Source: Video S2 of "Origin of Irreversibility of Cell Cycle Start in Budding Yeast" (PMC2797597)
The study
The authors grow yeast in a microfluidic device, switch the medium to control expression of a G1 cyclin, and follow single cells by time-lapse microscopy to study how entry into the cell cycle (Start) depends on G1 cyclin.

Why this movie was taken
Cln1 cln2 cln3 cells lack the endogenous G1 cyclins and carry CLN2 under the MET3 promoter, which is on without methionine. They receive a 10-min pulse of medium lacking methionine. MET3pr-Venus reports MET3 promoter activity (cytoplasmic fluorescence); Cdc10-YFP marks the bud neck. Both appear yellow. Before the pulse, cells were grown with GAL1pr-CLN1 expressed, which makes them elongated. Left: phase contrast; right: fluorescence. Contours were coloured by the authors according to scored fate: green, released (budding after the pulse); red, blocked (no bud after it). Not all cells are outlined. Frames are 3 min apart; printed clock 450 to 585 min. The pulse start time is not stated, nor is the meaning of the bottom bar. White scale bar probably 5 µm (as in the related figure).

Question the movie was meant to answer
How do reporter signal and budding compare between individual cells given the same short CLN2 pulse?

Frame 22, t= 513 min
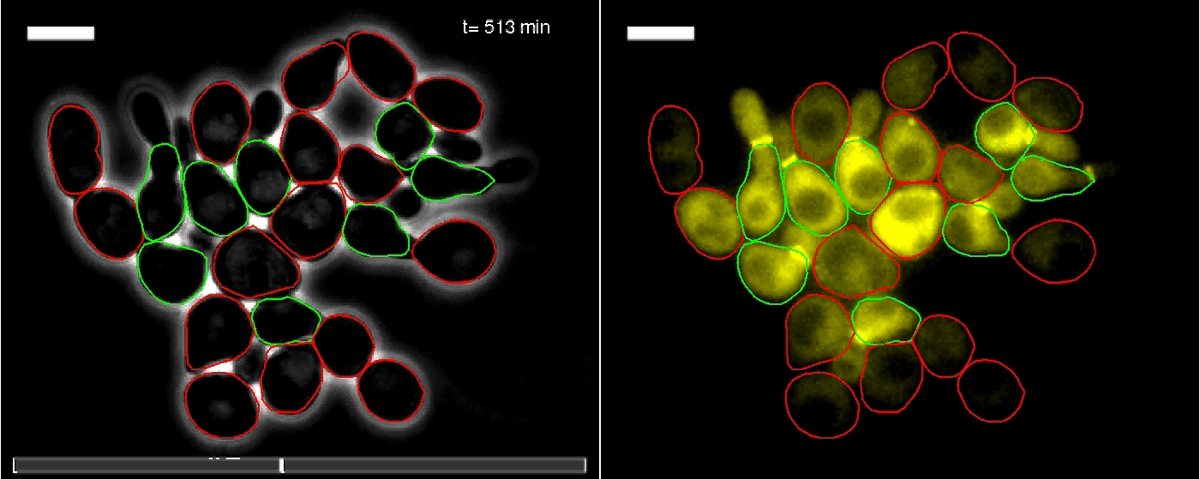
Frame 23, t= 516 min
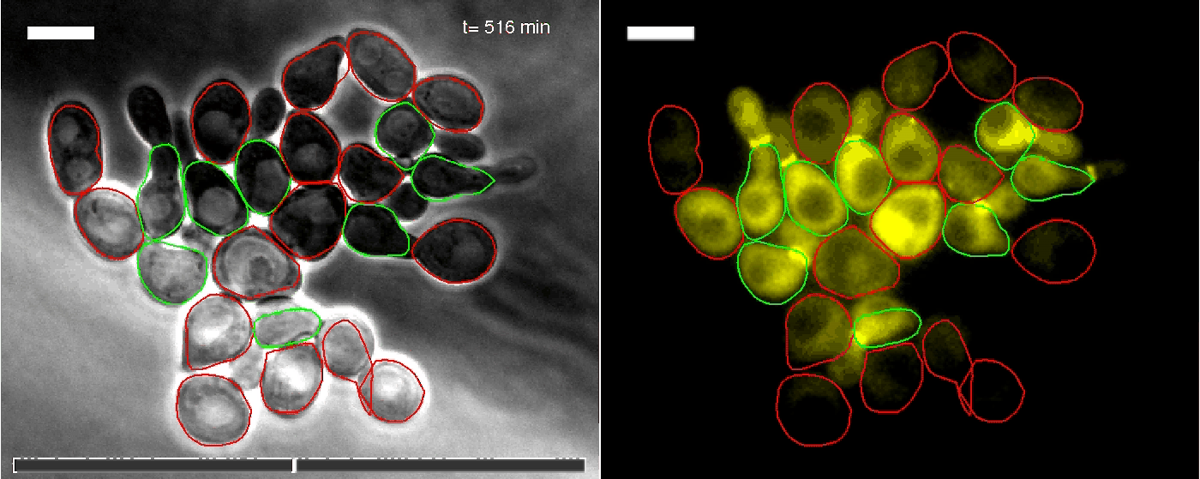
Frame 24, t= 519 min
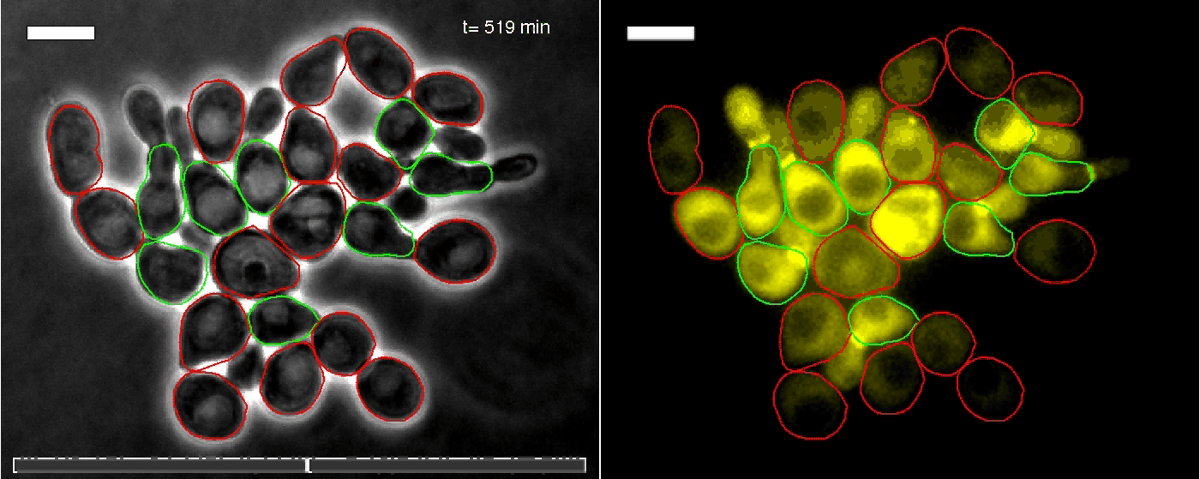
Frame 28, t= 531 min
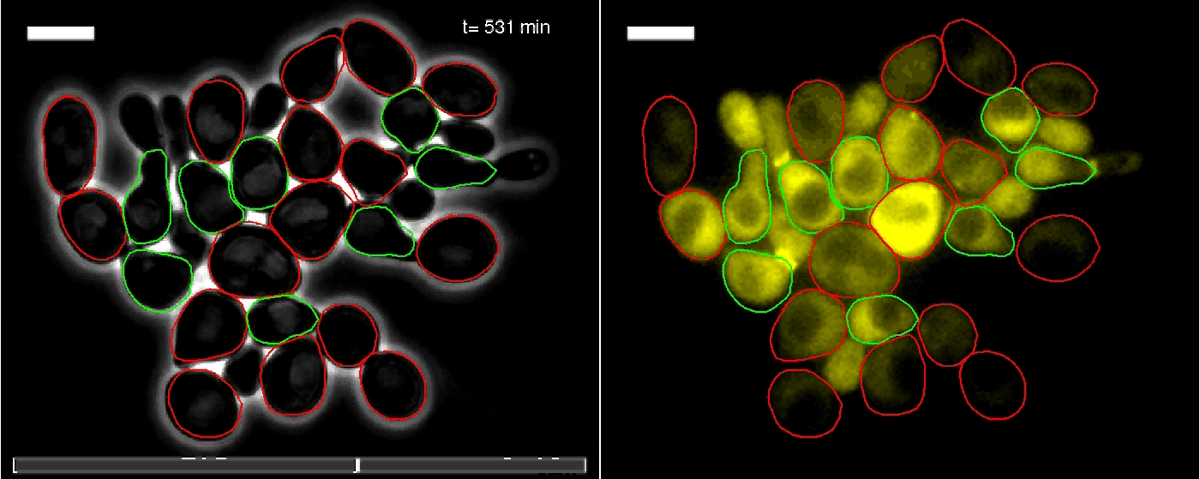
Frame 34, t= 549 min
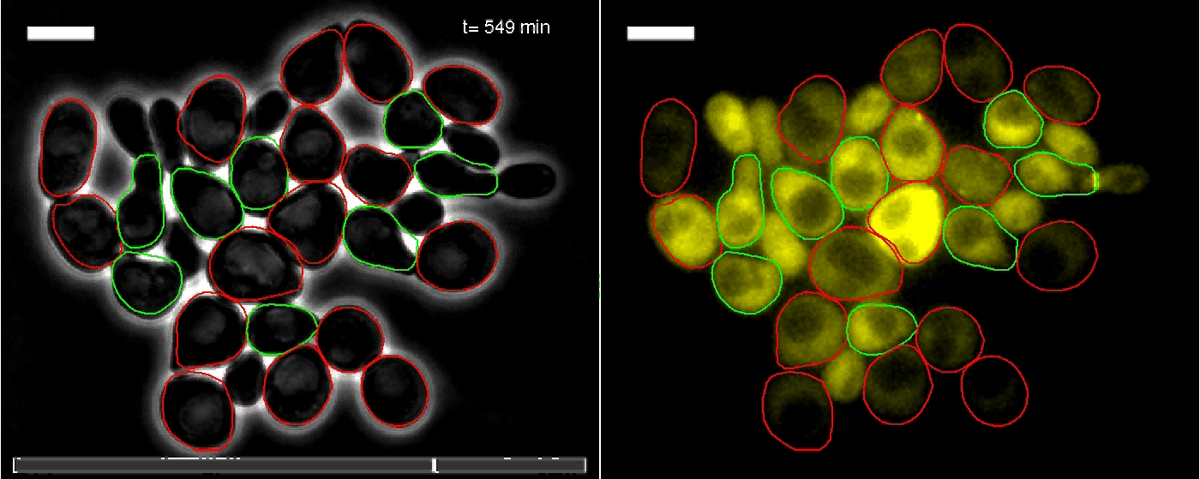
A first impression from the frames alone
Venus is not diluted in growing blocked cells and may still rise late. Frames: these cells hold or appear to gain brightness to 585 min, long after a pulse inferred near 460 min, while blocked cells nearly double in projected area over the movie. Known: a stable protein no longer made should be diluted by growth, and Venus maturation should be mostly finished. Inference: Venus is still being made in some cells (stable mRNA, promoter not fully off or reactivated in arrested cells), or cells thicken and widefield brightness hides dilution. This also bears on how long CLN2 is really supplied.

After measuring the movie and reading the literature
Late reporter brightness needs no ongoing gene activity
Three bright arrested yeast cells keep roughly the same reporter brightness while growing slowly, and their total signal creeps up by 11 to 16% in the last 40 minutes, which slow ripening of already made fluorescent protein can explain, although this movie cannot exclude a faint leak of the gene.

The first reader saw some arrested cells stay bright to the end while growing and asked whether Venus was still being made. The decisive tests, cycloheximide after the pulse or mRNA imaging, are not available, and my sensitivity test did not exclude a faint leak, so late synthesis remains open but unnecessary.

Brightness is roughly held in all three named cells between 534 and 585 min: slopes per 40 min are +6.5 +/- 2.9% (cortical spot), +1.3 +/- 5.0% (left-hand) and -2.4 +/- 3.6% (brightest, heavily clipped and so uninformative). It is not general: of eight bright blocked cells, one rises, two fall and five show no clear slope.

Blocked cells enlarge a median 1.78-fold over the movie (15 cells), but mostly before the signal levels off. Afterwards area by fluorescence grows 10-12% and total signal 11-16% in the three cells. The authors' outlines exaggerate late growth. A step at 516-519 min appears in 14 of 14 measured cells of both fates, is partly reversed at 528-531 min in 15 of 16, and shows in the paper's own traces; focus or illumination is the likely reason (inference). The method can see falling brightness: three of six released mothers decline.

Is the rise more than expected? The pulse ran from 450 to 460 min. The same group measured Venus maturation at 18.5 min, promoter shut-off within about 10 min and an onset lag of 16.8 min; independent work gives 20.8 min for mVenus. Without any leak, a simple model with that lag predicts +8, 9, 14 or 21% for mRNA half-lives of 3, 5, 10 or 15 min, so the observed values fit. Against this reading: if the mRNA lives 3-5 min, maturation alone falls short; base-subtracted cell 12 gains 19%; a 2% leak with short-lived mRNA fits equally well; and blocked cells summed gain 14% against 5% for the rest. A 5% leak predicts at least +21%, above the observed range.

Ripening of protein already made is thus the most likely main cause (about 70%), with a longer-lived message a possible addition and promoter leak less likely (about 10%). None of these mechanisms was tested directly. A longer Venus message would not lengthen CLN2 supply, whose message and protein decay in 5-10 min.

The paper plots the plateau to 540 min in Fig. 3B and to 135 min in Fig. S2B. The two movies opened lack this reporter. What is left as new is only a small late rise in three cells.

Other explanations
1) Common focus or illumination step, saturation, neighbour spill and contour growth. About 90% as a contributor to the apparent gain from frame 22, about 10% as sole cause. For: steps in 14 of 14 and 15 of 16 cells, clipping in cell 11, contour jumps. Against: unsaturated cell 12 still gains 14% after the steps.
2) Venus mRNA half-life of 15 min or more, so translation continues after shut-off. About 25% as a contributor. For: gives +15-21%. Against: 10 min suffices for +14%. It would not prolong CLN2, whose message and protein decay quickly.
3) Residual promoter leak or reactivation, the first reader's lead idea. About 10%. For: a 2% leak fits as well as none; the mean of 1 of 8 bright blocked cells rises. Against: published shut-off bound of about 10 min, coherent across the population; 2 of 8 bright blocked cells fall; Fig. S2B levels off. A 5% leak predicts +21% or more, above the observed range.
4) Growth partly vacuolar or in thickness, hiding dilution in widefield. About 30% as a contributor, untested. Dark vacuole-like areas are visible. It could hold the mean but not raise the total.

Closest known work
Nearest: PMC2194624 (opened, passages). Same group, device and promoter; stable-Venus maturation 18.5 min by cycloheximide chase, MET3pr shut-off about 10 min or less, lag 16.8 min, swelling after synthesis stops, no bleaching decay over 2 h at low light. Left as new: only the size of the late total rise (11-16%) in three blocked cells, and a small gap to released cells that is within uncertainty.
PMC8938947 (opened, passages): mVenus maturation 20.8 min (CI 11.5-31); fluorescence rises after cycloheximide. Differs: other promoters, cycling cells.
PMC6386581 (opened, passages): oversized G1-arrested yeast show cytoplasm dilution and impaired induction. Differs: much longer arrest, no pulse of stable reporter.
PMC2797597: the source, opened.
Seen in search lists only: PMC10130656, PMC4016136.

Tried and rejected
My first draft said that no blocked cell has a rising mean after 534 min; a per-cell slope test showed this was wrong (cell 7, and dim cells 6, 19, 21 rise). Its model assumed only an 8-min delay; the published 16.8-min lag widened the prediction, and adding a leak showed that late synthesis cannot be excluded. Author-contour totals (+35% for cell 12) rejected because contours jump. Frame 22 to 46 comparison rejected because of the common step. Cell 11 mean rejected as saturated. Dim cells rejected as dilution controls (clipping; half-maximum areas erratic). A 39-min maturation model gives 19-26% at mRNA 3-10 min, but measured values are near 18-21 min. S3 rejected as a control: different promoter and destabilised reporter. Searches 25-27 gave nothing closer.

